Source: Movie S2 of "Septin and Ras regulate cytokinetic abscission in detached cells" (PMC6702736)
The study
The authors collect mitotic human BJ fibroblasts by shake-off and compare how they go through the end of cell division when attached to fibronectin or kept in suspension. They use three lines: BJ (hTERT-immortalized, non-transformed), BJ-LT (also expressing SV40 large T antigen) and BJ-LT-Ras (also expressing an oncogenic HRas mutant).

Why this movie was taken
It is part of the description of cytokinesis under attached conditions, alongside a similar movie of BJ-LT cells. It shows BJ-LT-Ras cells plated on a fibronectin-coated surface, with no drug treatment described. It is a single panel of transmitted light (the methods give phase contrast, 20× or 40× objective) with no fluorescent marker. There are 30 frames, about 5 min apart judging by the printed clock, which runs from 0 to about 2 h 25 min. The clock gives acquisition time; the time since plating is not stated. Scale bar 20 µm.

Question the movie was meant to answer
How does cytokinesis proceed in an attached BJ-LT-Ras cell, how far does it get, and over what time?

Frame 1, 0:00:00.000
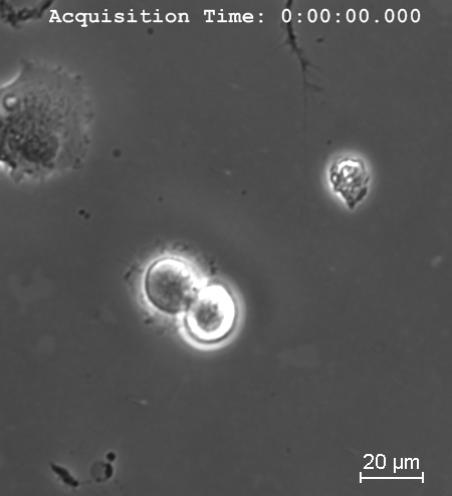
A BJ-LT-Ras fibroblast is being filmed late in division, with its furrow already deep: two round daughters, each roughly 17 µm across, sit pressed together at a narrow waist. Ingression began before recording, so the frame cannot date anaphase, and phase contrast cannot show whether the waist still holds an open cytoplasmic connection.

In animal cells generally, RhoA at the equator drives an actomyosin ring that pinches the cell down onto the spindle midzone, leaving a thin microtubule-filled bridge around the midbody. ESCRT-III then cuts that bridge, often an hour or more later. Meanwhile the daughters lose mitotic rounding and rebuild integrin adhesions, here on fibronectin, and their pulling on the substrate can stretch the bridge. The experiment asks how far this goes in attached cells carrying large T and oncogenic Ras, against cells in suspension.

Neither daughter has spread yet. One has a strong phase halo, so it is tall and probably barely attached; its sister is less refractile, with small dark specks around its margin that could be early adhesive processes, retraction remnants or debris. A broad, flat cell nearby shows that this surface supports spreading. A small, crumpled cell on the other side may be unhealthy.

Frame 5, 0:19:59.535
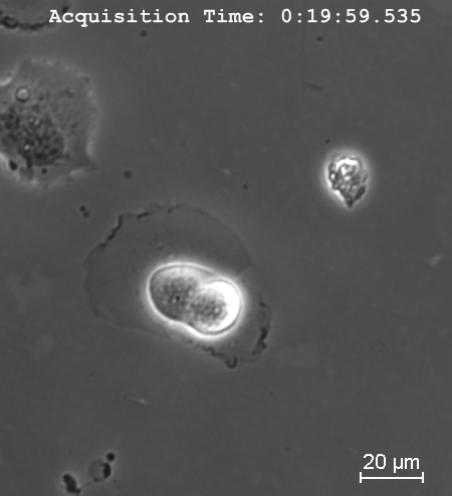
Both daughters are re-attaching to fibronectin while still pressed together, and spreading has outpaced their separation. The less refractile daughter leads: a thin lamella fans out by 5 min and reaches about 20 µm beyond its rounded body, its outer edge advancing roughly 0.6 µm/min. Its sister shows a clear margin only from about 10 min and remains taller. The dark, crinkled edges are probably membrane ruffles, so the first frame's specks now look like early protrusions. In spreading fibroblasts generally, integrin engagement activates Rac and Arp2/3-driven actin assembly; mutant Ras may enhance this, but this movie cannot test it.

The waist has become broader and shallower, and the line between the bodies, still distinct at 15 min, is now hard to follow. This could be furrow regression, or flattening daughters overlapping around a hidden narrow bridge. A cleft between their lamellae suggests two separate fronts. No abscission is evident, and phase contrast cannot settle whether cytoplasm is still shared.

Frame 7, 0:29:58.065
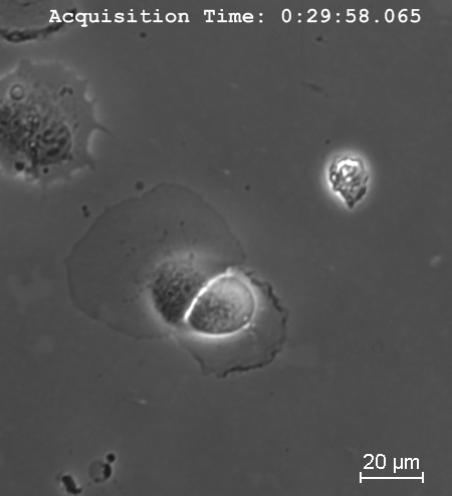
The two daughters are flattening as separate cells, one ahead of the other. The leading daughter has lost its halo by 25 min: its rounded body has sunk into a low, granular mound, with a few dark granules, probably vesicles or other organelles, now out in its lamella. Its front still advances about 0.6 µm/min, but the ruffles have gone from its edge, which is smoother and probably protruding more steadily. The sister's ruffled margin has moved out by roughly 5 µm on its far side; its body is still domed, though its bright cap faded by 30 min.

A sharp boundary, visible from 25 min, now spans the contact between the bodies, and the lamellae meet at clefts on both sides. This argues against the furrow regression considered earlier; the blurred waist was more likely two tall bodies overlapping optically. The bright line is a halo at a height step, so it could hide a narrow bridge, and abscission cannot be called.

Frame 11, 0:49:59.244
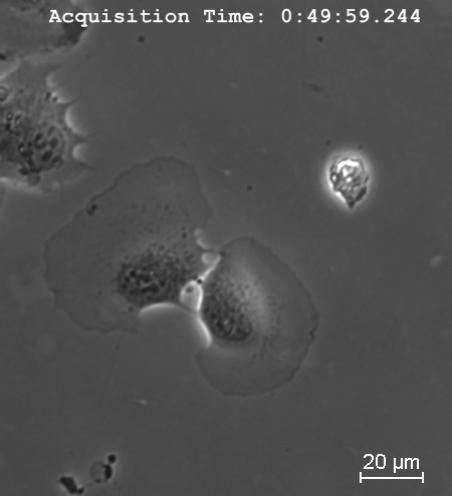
The daughters are now polarising away from each other and pulling the division site open. The second daughter has caught up: its dome flattens, its ruffles give way to a smooth lamella between 40 and 45 min, and its far edge advances about 10 µm (0.5 µm/min). The first daughter's front has slowed to roughly 0.4 µm/min. Their granular bodies have moved from about 14 to 26 µm apart.

From 40 min, the margins facing the old furrow retract into smooth, concave arcs, as expected of edges under actomyosin tension between anchored points. By 50 min the boundary has opened into small gaps crossed by narrow connections, so furrow regression is now very unlikely.

A compact dark dot interrupts the middle of the boundary from 40 min and lies on the central connection by 50 min. Its position fits a midbody, but a granule or debris would look similar, and a paler body sits in the gap beside it. Some strands may be retraction fibres or simple cell contacts. Abscission is not visible; traction is probably loading whatever bridge remains.

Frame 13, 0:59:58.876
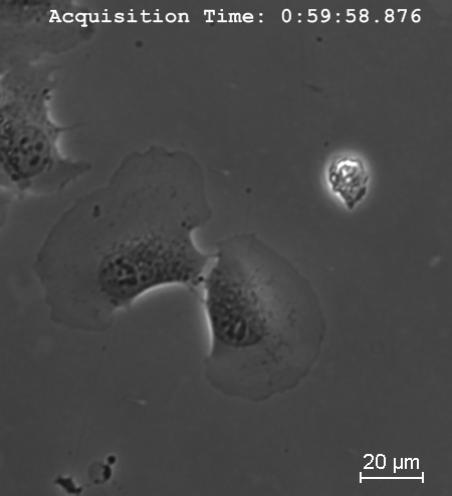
The daughters have shifted from spreading to pulling apart: their outer fronts slow to roughly 0.2-0.3 µm/min, while the nuclear regions move from about 32 to 40 µm apart. In both cells, a rounded nucleus with dark, nucleolus-like bodies can now be made out on the side away from the sister, with granular cytoplasm, probably organelle-rich, trailing back toward the division site. Nuclear envelopes had probably re-formed earlier and only became visible as the cells flattened.

The free margins beside the contact lengthen into longer concave arcs, consistent with actomyosin tension. Between 55 and 60 min, the pocket on the wider-opening side collapses to a slit, so its bounding strand has either been drawn into the central connection or released.

The dark dot stays on that connection at nearly the same place for 10 min. This modestly favours a midbody over a drifting granule, but the cells remain joined and abscission is not evident.

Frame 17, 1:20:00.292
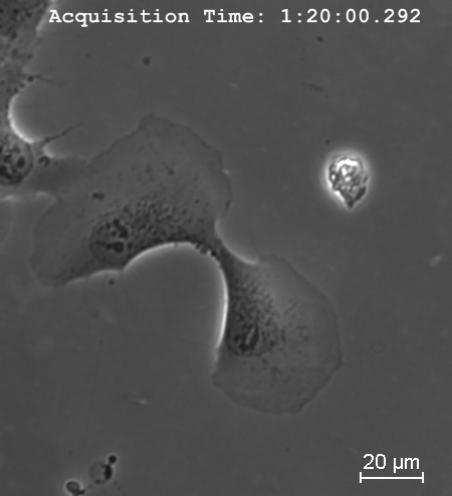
The daughters keep pulling apart, but the sheets beside the bridge have closed up into a smooth neck. Between 60 and 70 min the slit beside the central connection closes, and from 75 min no boundary crosses it; granular cytoplasm approaches it from both sides and the neck is roughly 5 µm wide, while the nuclei separate from about 40 to 53 µm. Two tightly apposed or overlapping margins around a narrow bridge would look like this. A bridge that has widened again, the start of furrow regression, would too, but it fits less well with cells that are still moving apart, and phase contrast cannot show whether cytoplasm is shared.

The compact dark dot persists, moving with the neck and lying on its inner edge. It stays darker than the row of paler specks along the first daughter's adjoining margin, so it remains a midbody candidate, possibly marking where the true bridge runs.

The first daughter again advances its far front, at about 0.5 µm/min, meeting a neighbouring cell, while its margin beside the nucleus retracts into taut arcs. The second gains about half as much. Both remain polarised, with opposing traction probably stretching the neck. Abscission is not evident.

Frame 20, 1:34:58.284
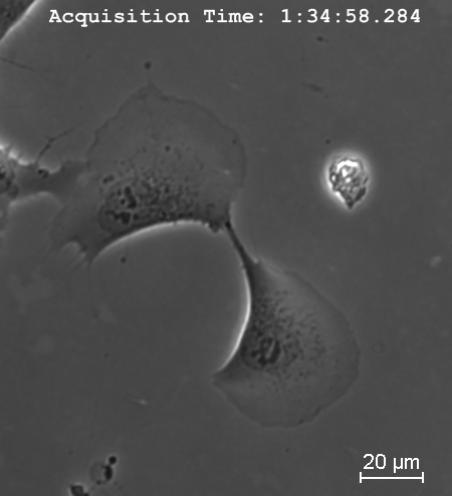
The daughters are drawing their junction out into a thin stalk. From 85 min the neck narrows steadily, from about 5 µm to under 2 µm, as the nuclei move from about 53 to 65 µm apart and granular cytoplasm withdraws from it into the second daughter. This makes furrow regression unlikely; the broad neck was probably overlapping margins or trailing cytoplasm around a narrow link.

Both cells are migrating. The first daughter's front advances about 0.6 µm/min and its nucleus follows by about 10 µm, while its far rear corner retracts, leaving thin strands, probably retraction fibres. The second advances at roughly 0.4 µm/min, one trailing corner staying anchored. Their opposing traction, with actomyosin contraction at the rear, probably stretches the stalk.

The compact dark dot followed since 40 min moves from the neck's edge into the stalk itself as the neck thins, and now sits where the stalk meets the first daughter, apart from the paler specks on that cell's margin. Staying on the link through this remodelling strengthens the midbody reading, though without a marker a membrane fold is possible. The stalk remains intact, so abscission is not evident.

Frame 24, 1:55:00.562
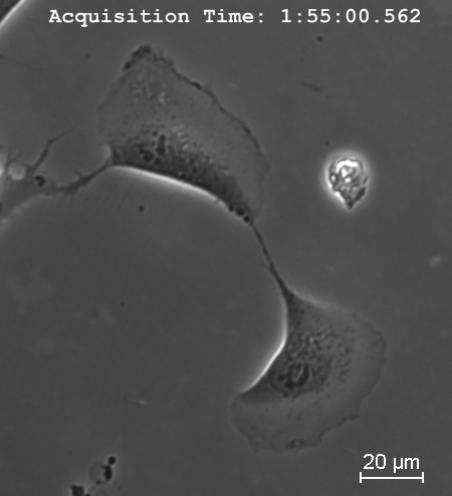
The daughters are stretching the bridge by crawling apart, and their nuclei separate fastest when the first daughter's rear lets go. Its anchored corner, already peeling at 1:40, is released by 1:45, leaving a short, taut rear margin and only a slim contact with the neighbouring cell. The nuclei separate from about 65 to 86 µm, mostly between 1:40 and 1:50. Probably, actomyosin contraction and adhesion turnover free the rear so the nucleus can catch up. The stalk itself lengthens most just afterwards, between 1:45 and 1:50.

The first daughter's front meanwhile slows after 1:40 and becomes ruffled, suggesting protrusions that lift rather than attach. The second front gains about 0.35 µm/min, and its trailing corner slides forward.

The stalk lengthens from about 14 to 23 µm and thins to roughly 1 µm, near what this microscope can resolve. It stays nearly straight while shifting sideways, so it is probably taut and weakly attached. The dark dot stays exactly where the stalk leaves the first daughter as that margin moves. This fits a midbody held at one end of the bridge, although the clustered granules beside it could be unrelated. The stalk remains unbroken, so abscission is still not evident.

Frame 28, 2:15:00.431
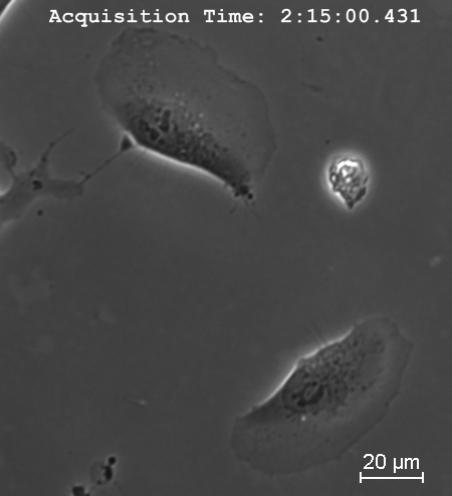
The daughters have finally separated. The bridge parts between 2:10 and 2:15, at least 2 h 10 min after furrowing was already deep. Furrow regression is ruled out for this division.

Before the break, the link lengthens from roughly 23 to 41 µm and thins to a faint thread. Until 2:05 it is a very thin stretch on the first daughter's side continuing into a thicker tail of the second. The fastest lengthening, between 2:05 and 2:10, comes as the second daughter withdraws that tail, while the nuclei separate more gradually (about 86 to 99 µm over the 20 min). By 2:15 no strand is visible, and fine fibres, probably retraction fibres, fringe both facing margins.

The dark dot stands clear of the first daughter's granules on the thread from 2:05 and remains at that daughter's tip after the break, so the link parted on the second daughter's side of it. That suits a midbody: a bridge cut on one side leaves the midbody with the opposite daughter (PMC6174351).

ESCRT-III could have cut the bridge, or traction snapped it. Traction can rupture the bridge in BJ fibroblasts held in suspension and re-plated, without ESCRT (PMC5823655); cytoplasmic exchange may also have ended earlier. The first daughter's front is smoothing again, and only a thread joins it to the neighbouring cell.

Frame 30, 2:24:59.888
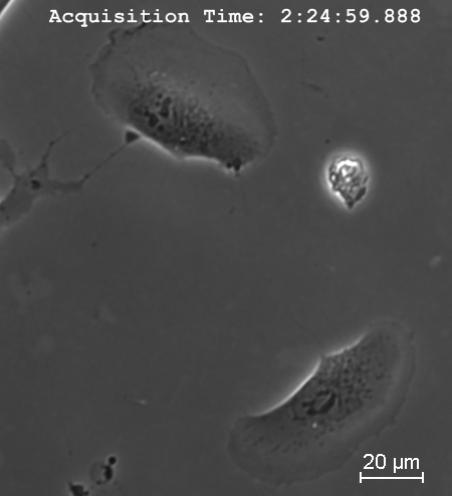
The daughters stay separate and migrate as independent polarised cells: no strand reappears between them, and the nuclei move from about 96 to 105 µm apart. The first daughter reels in the stub of the bridge, slowly until 2:20, then by about 7 µm in 5 min, probably by actomyosin contraction as its last rear adhesions release. A faint speck remains where its retraction fibres had ended, perhaps material left on the fibronectin.

The dark body joins the cluster at the tip and travels with it. This fits an inherited midbody remnant, but granules or folded membrane remain possible.

The second daughter's fringe of fibres disappears, and its rear margin draws into two concave arcs meeting at a point, as expected of tension between anchors; its front gains about 0.3 µm/min. The first daughter's front ruffles on one side and smooths on the other, while its thread to the neighbour persists.

This attached BJ-LT-Ras cell therefore completes visible separation, though one unlabelled division cannot show whether Ras or traction was responsible.

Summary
Cytokinesis here ran alongside re-attachment. At clock 0 the furrow was already deep between two rounded daughters. Both spread on fibronectin, one flattening about 15-20 min ahead of the other, with fronts advancing 0.5-0.6 µm/min; presumably integrin signalling drove actin assembly at those edges. From 40 min the margins facing the division site drew into concave arcs, probably under actomyosin tension, and the daughters polarised away from each other. Their nuclear regions were about 40 µm apart by 1:00. A single dark dot, a candidate midbody, stayed at their junction from 0:40.

The junction did not thin steadily. It looked like a continuous neck about 5 µm wide at 1:20, then narrowed from 1:25 to a stalk under 2 µm by 1:35. Migration and rear release stretched this to about 23 µm at 1:55 and 41 µm at 2:10. It parted between 2:10 and 2:15, leaving the dot with the first daughter, and by 2:25 two polarised cells were moving independently, nuclei about 105 µm apart. ESCRT-III is known to cut such bridges in other cells, but no molecule was seen here.

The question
The movie answers this partly. It shows clearly that this attached BJ-LT-Ras cell goes from a deep furrow (0:00), through spreading (0:30) and bridge stretching (1:55), to visible separation between 2:10 and 2:15, with the daughters still apart at 2:25. Furrow regression did not occur.

Total duration is unknown, because ingression preceded recording; 2 h 10 min is a minimum from deep furrow to visible separation. For scale, most attached non-transformed BJ cells finish within 2-3 h of plating (PMC5058720). Phase contrast cannot show when cytoplasmic exchange stopped, or whether regulated abscission or mechanical rupture ended the bridge. Other work leaves both open: BJ cells with FAK inhibited stretched their bridges without separating (PMC5058720), yet bridges of BJ cells held 3 h in suspension and re-plated ruptured under traction without ESCRT (PMC5823655). With one division and no comparison in this movie, it cannot establish what attachment or Ras contributed.

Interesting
1. Separation came in bursts tied to rear release. The nuclei separated fastest as the first daughter's rear corner let go (1:40-1:50), with a step in stalk length just after (1:45-1:50); the stalk's largest step came as the second daughter withdrew its tail (2:05-2:10), when the nuclei moved little more. Rear release may load the bridge. The timing is clear, causation uncertain. Traction force microscopy, local myosin inhibition, or laser-cutting the bridge while imaging labelled ESCRT-III would test it.

2. One dark dot can be followed at the junction from 0:40 until it stays with the first daughter, also the earlier spreader; the break fell on the other side of it. It is probably the midbody, inherited by one daughter, with moderate confidence: a similar single dot sits on the thin bridge of an attached BJ-LT cell in the same study, but there is no marker and other granules lie nearby. Live MKLP1 or CEP55 labelling across many divisions would identify it and test any link with spreading order.

3. The junction apparently widened at 1:10-1:20 before thinning. It may have partly reopened, or margins may have overlapped around a narrow bridge; I favour overlap, with moderate confidence, since the dot persisted on the neck's edge and ended up in the thin stalk. Membrane labelling with confocal sections would show the geometry, and photoactivating a cytoplasmic protein in one daughter would test exchange.

